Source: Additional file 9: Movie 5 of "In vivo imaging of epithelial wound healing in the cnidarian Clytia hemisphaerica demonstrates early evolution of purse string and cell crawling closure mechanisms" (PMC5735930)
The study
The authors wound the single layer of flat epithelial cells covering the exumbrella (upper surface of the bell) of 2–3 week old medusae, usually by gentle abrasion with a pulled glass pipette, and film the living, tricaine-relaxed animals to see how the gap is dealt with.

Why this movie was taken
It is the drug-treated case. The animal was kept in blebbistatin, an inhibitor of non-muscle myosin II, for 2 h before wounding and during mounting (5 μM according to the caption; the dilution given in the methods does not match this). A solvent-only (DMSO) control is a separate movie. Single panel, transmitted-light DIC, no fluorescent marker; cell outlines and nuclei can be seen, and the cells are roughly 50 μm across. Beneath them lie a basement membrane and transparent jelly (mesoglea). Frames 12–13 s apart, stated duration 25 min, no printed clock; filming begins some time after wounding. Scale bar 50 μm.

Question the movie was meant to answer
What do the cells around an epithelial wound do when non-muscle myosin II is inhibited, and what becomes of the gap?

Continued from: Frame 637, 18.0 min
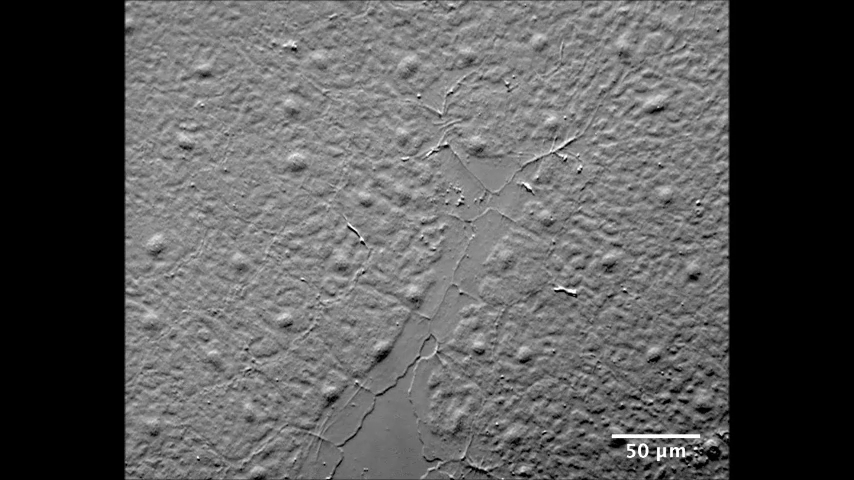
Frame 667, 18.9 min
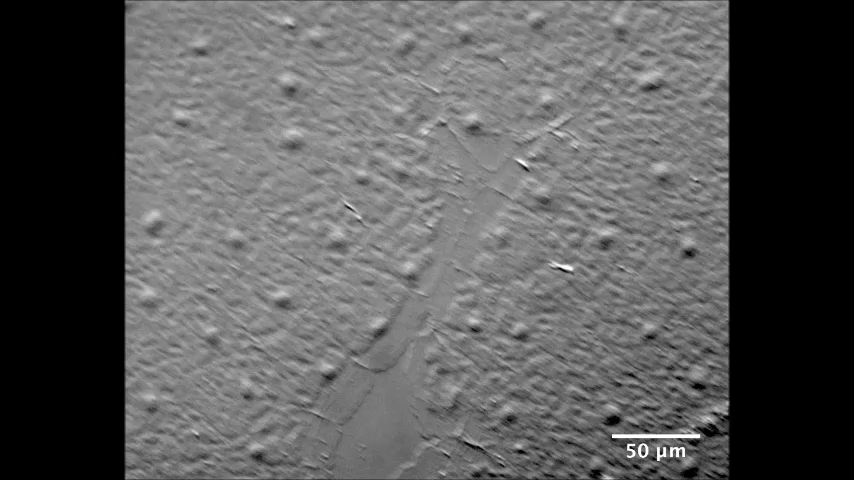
The sealed part of the wound holds, and the epithelium gains little over this interval. Facing nuclei beside the contacts keep their spacing to within about 1 µm, so I see no further convergence of the sheets. Before the last frame, the pocket of bare matrix left below the middle contact looks slightly smaller and rounder, as it would if the surrounding lamellae were spreading in from all sides. The change is near the resolution limit, though, and the pocket cannot be traced at the end.

At 18.9 min the whole tissue has jumped about 17 µm within one frame interval, reversing the slow drift, and is smeared by motion. Nuclei on both sides move equally, so this is recentring or whole-animal movement, not crawling or an uneven bell contraction. The upper cell's pointed front stays in place between its neighbours and no gap visibly reopens, but fine seams are too blurred to exclude a small separation. The lower gap remains open.

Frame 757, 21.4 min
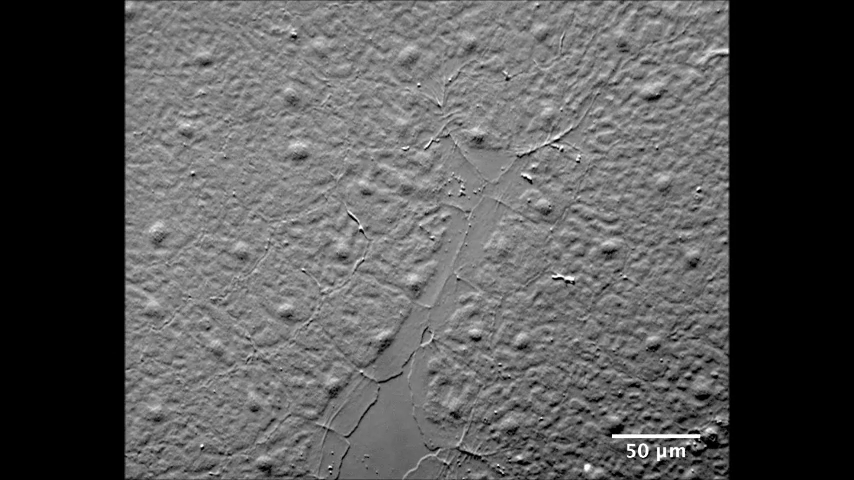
The sealed upper wound has held, and the last note's doubt is settled: with focus restored, the seam runs unbroken from the upper cell's pointed front to the middle contact, with no reopened gap, and the tiny bare patch under that front has closed too. Contacts that survive such a jolt without normal myosin II activity are probably adhesive, either to each other or to the matrix, but junctions and overlap still look alike. The seam stays thin and flat, with smooth lamellae on both sides: the cells have met, but the tissue has not drawn together along the line.

The bare pocket below the middle contact persists, shrinking from about 7 to 5–6 µm wide and becoming a small oval. The surrounding lamellae are probably creeping in from its edges. A tiny contracting ring could look similar, but this slow shrinkage fits the protrusion seen elsewhere.

Facing nuclei converge by only about 1–1.5 µm over these 2.5 min, far below the 2 µm/min of the early movie. The sheets thus slow once their fronts have met above, although matrix is still bare below. The lower gap narrows only slightly and stays scalloped, about 20 µm wide near its top and 30 µm further down.

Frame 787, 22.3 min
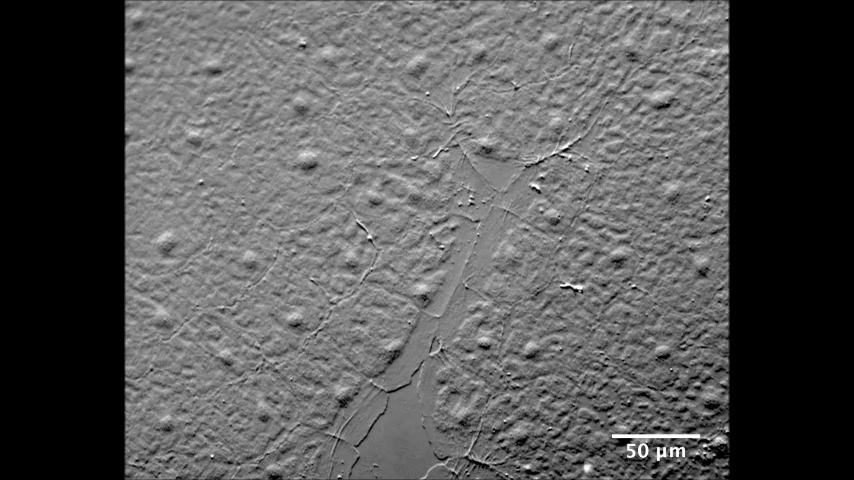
The epithelium mainly holds what it has closed: over this interval of just under a minute, advance in blebbistatin is too small to resolve. With a shared drift of about 7–8 µm removed, nuclei facing each other across the lower seam come at most 1–2 µm closer, and nuclei farther up keep their spacing. The lower gap stays about 20 µm wide near its top, with its scalloped margins intact, so neither crawling nor convergence has visibly gained ground there.

The small oval pocket below the middle contact also persists. It may be slightly narrower, but the change is near the resolution limit. A pocket that lingers while surrounded by lamellae gives no sign of rapid purse-string closure, though a slow ring is not excluded.

The seam above remains continuous through a brief focus change, supporting stable attachment to neighbours or matrix. Folds still radiate from the right-hand cell junction by the lower gap, probably marking strain in the sheet; their sharper look now may only be focus.

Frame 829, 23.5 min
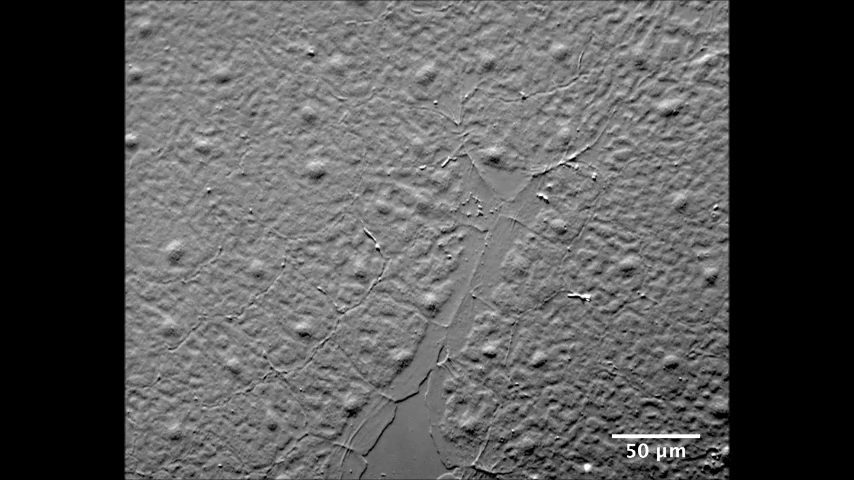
The epithelium again mostly holds what it has closed, still with myosin II inhibited. Beyond a shared drift of about 7 µm, nuclei facing each other across the lower seam keep their spacing to within about half a micrometre, and the pair nearest the head comes less than 1 µm closer. The convergence of the sheets has therefore all but stopped.

The pocket below the middle contact is still nearly 5 µm wide, hardly slimmer than a minute earlier; any creeping in from its sides is now very slow. The lower gap loses at most 1–2 µm from a width approaching 30 µm, and its scalloped margins show no sign of being pulled taut.

The seam stays continuous through another brief defocus, and the upper cell's pointed front keeps its place between its neighbours. What was closed therefore stays closed without full myosin II force, but progress is now slow, and the remaining matrix is still uncovered where the fronts lie farthest apart.

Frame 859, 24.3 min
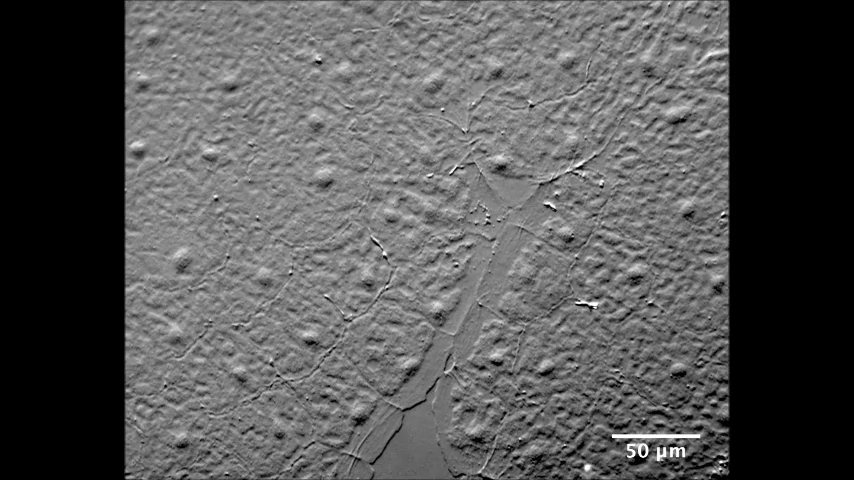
The epithelium holds its arrangement in blebbistatin, and the small pocket left below the middle contact is still open. It narrows from just under 5 µm to about 4.5 µm, a change near the measurement limit and much slower than its shrinkage between 18 and 21 min. Lamellae on its flanks may still be creeping in, but they are not sealing it quickly. No tiny ring rounds it up either: it remains an elongated slit along the line of the seam, with folds radiating from its right-hand corner that probably mark strain in the cell there.

Beyond a shared drift of about 6 µm, nuclei facing each other across the seam keep their spacing, so I see no further convergence of the sheets. The lower gap's scalloped margins also gain nothing I can resolve, leaving matrix bare there. The seam above stays continuous and flat. Late in the movie, then, both spreading and sheet movement have nearly stopped, with one small and one wide opening left.

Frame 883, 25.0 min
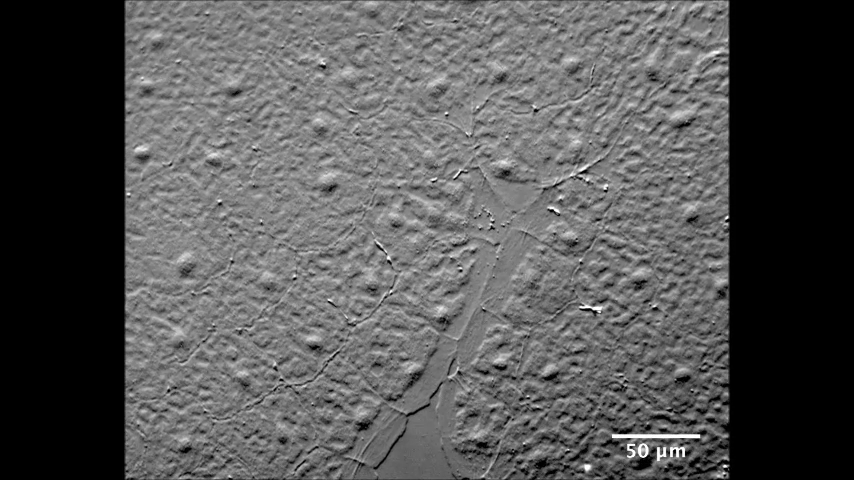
The epithelium holds its arrangement to the end of the movie, still with myosin II inhibited. Beyond a shared drift of about 3 µm, nuclei facing each other across the seam keep their spacing and the lower gap stays about 18 µm wide near its top. The slit below the middle contact also persists essentially unchanged.

Over the full 25 min, the marginal cells covered the upper wound with lamellae that met piecemeal, probably through actin-driven spreading, while connected sheets moved in over the matrix from the first minutes until the fronts met. The scalloped lower margin never pulled taut. Covering the matrix therefore apparently does not need full myosin II activity, though incomplete inhibition cannot be excluded.

What has not happened is any drawing together afterwards. More than 10 min after the first contact across the middle, the seam is still a thin, flat line between smooth lamellae, without a raised scar. Contraction after contact is the step most likely to be missing, and the seams may be adhering junctions or mere overlaps.

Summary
The exumbrella epithelium is a single flat sheet on matrix over jelly. Its marginal cells cover bare matrix by extending thin lamellae, probably driven by actin polymerization. In blebbistatin these lamellae are present from 0.0 min, and neighbouring ones merge into a joined front at the head of the gap by about 3.6 min.

The opposing sheets also converge from the first minutes, at about 2 µm/min until 12.9 min. Over the whole movie facing nuclei come roughly 27–37 µm closer, while spacing at right angles to the left margin changes little. Until about 10 min, specks on the floor keep a common motion that changes abruptly at each margin, so the cells travel over the matrix, including those far behind the front. Near the head, two neighbouring right-hand cells also come about 13 µm closer along the margin.

Lamellae meet across the narrow middle at about 12.9 min and just above it at about 15.5 min. The head is mostly sealed by 17.2 min and convergence then falls to under 0.5 µm/min. At about 18.0 min another contact encloses a small pocket. The sealed part survives the jolt at 18.9 min. At 25.0 min a slit remains of the pocket, and the lower gap is open.

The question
With myosin II inhibited, marginal cells still spread lamellae, the sheets behind them still migrate, and opposing fronts still meet, so the upper gap is covered while the lower gap only narrows.

The 0.0 and 3.9 min frames show lamellae on scalloped margins, the 14.5 min frame shows contact across the middle, and 25.0 min shows the long seam with matrix bare below it. Contact spreads piecemeal without an obvious contracting ring, favouring crawling over a purse string.

The difference from the solvent control comes after contact. In the DMSO movie, the fronts meet and the tissue then draws into a raised, puckered seam with radiating folds, and the smooth lamellae disappear. Here the seam stays flat and flanked by smooth lamellae for 12 min. Crawling and migration therefore apparently do not need full myosin II activity, but the later contraction probably does. This agrees with other Clytia work: under blebbistatin, lamellipodia cross small wounds but the wounds do not heal, and junctional actin cables do not form (PMC13329811). One movie of each cannot show how complete the inhibition was, whether the drug slowed coverage, or whether the lower gap eventually closed; the wounds differ in size and shape. If images really were 12–13 s apart, the movie lasted nearer 31 min and true rates are about a fifth lower.

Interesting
1. The left sheet moves toward the wound almost as a block. Marginal lamellae may tow connected cells, or cells further back may crawl too; in other large Clytia wounds, cells behind the margin form wound-facing protrusions (PMC13329811). I am confident that the sheets move over the matrix, but not of what drives the rear cells. Cutting lamellae by laser and imaging actin in the rear cells, with and without blebbistatin, would separate these.

2. Two small bare patches were enclosed. The first, at about 15.5 min, filled within about 2.5 min; the second, at about 18.0 min, shrank from about 8 to 4.5 µm and then stalled. Myosin II is therefore not strictly needed to fill a small hole. The second lies beside folds and the open gap, so local strain may hold it open, which is a guess. Matched small holes could be timed in DMSO, several blebbistatin doses, and an Arp2/3 inhibitor.

3. Smooth, thin bands still flank the seam at 25.0 min, whereas they vanish in the DMSO movie. Without contraction, thick cytoplasm is probably not drawn up to the seam, and the fronts may overlap instead of joining. The bands are clear; whether the seam is a junction is not. Membrane and junction markers, electron microscopy and drug washout would test this.

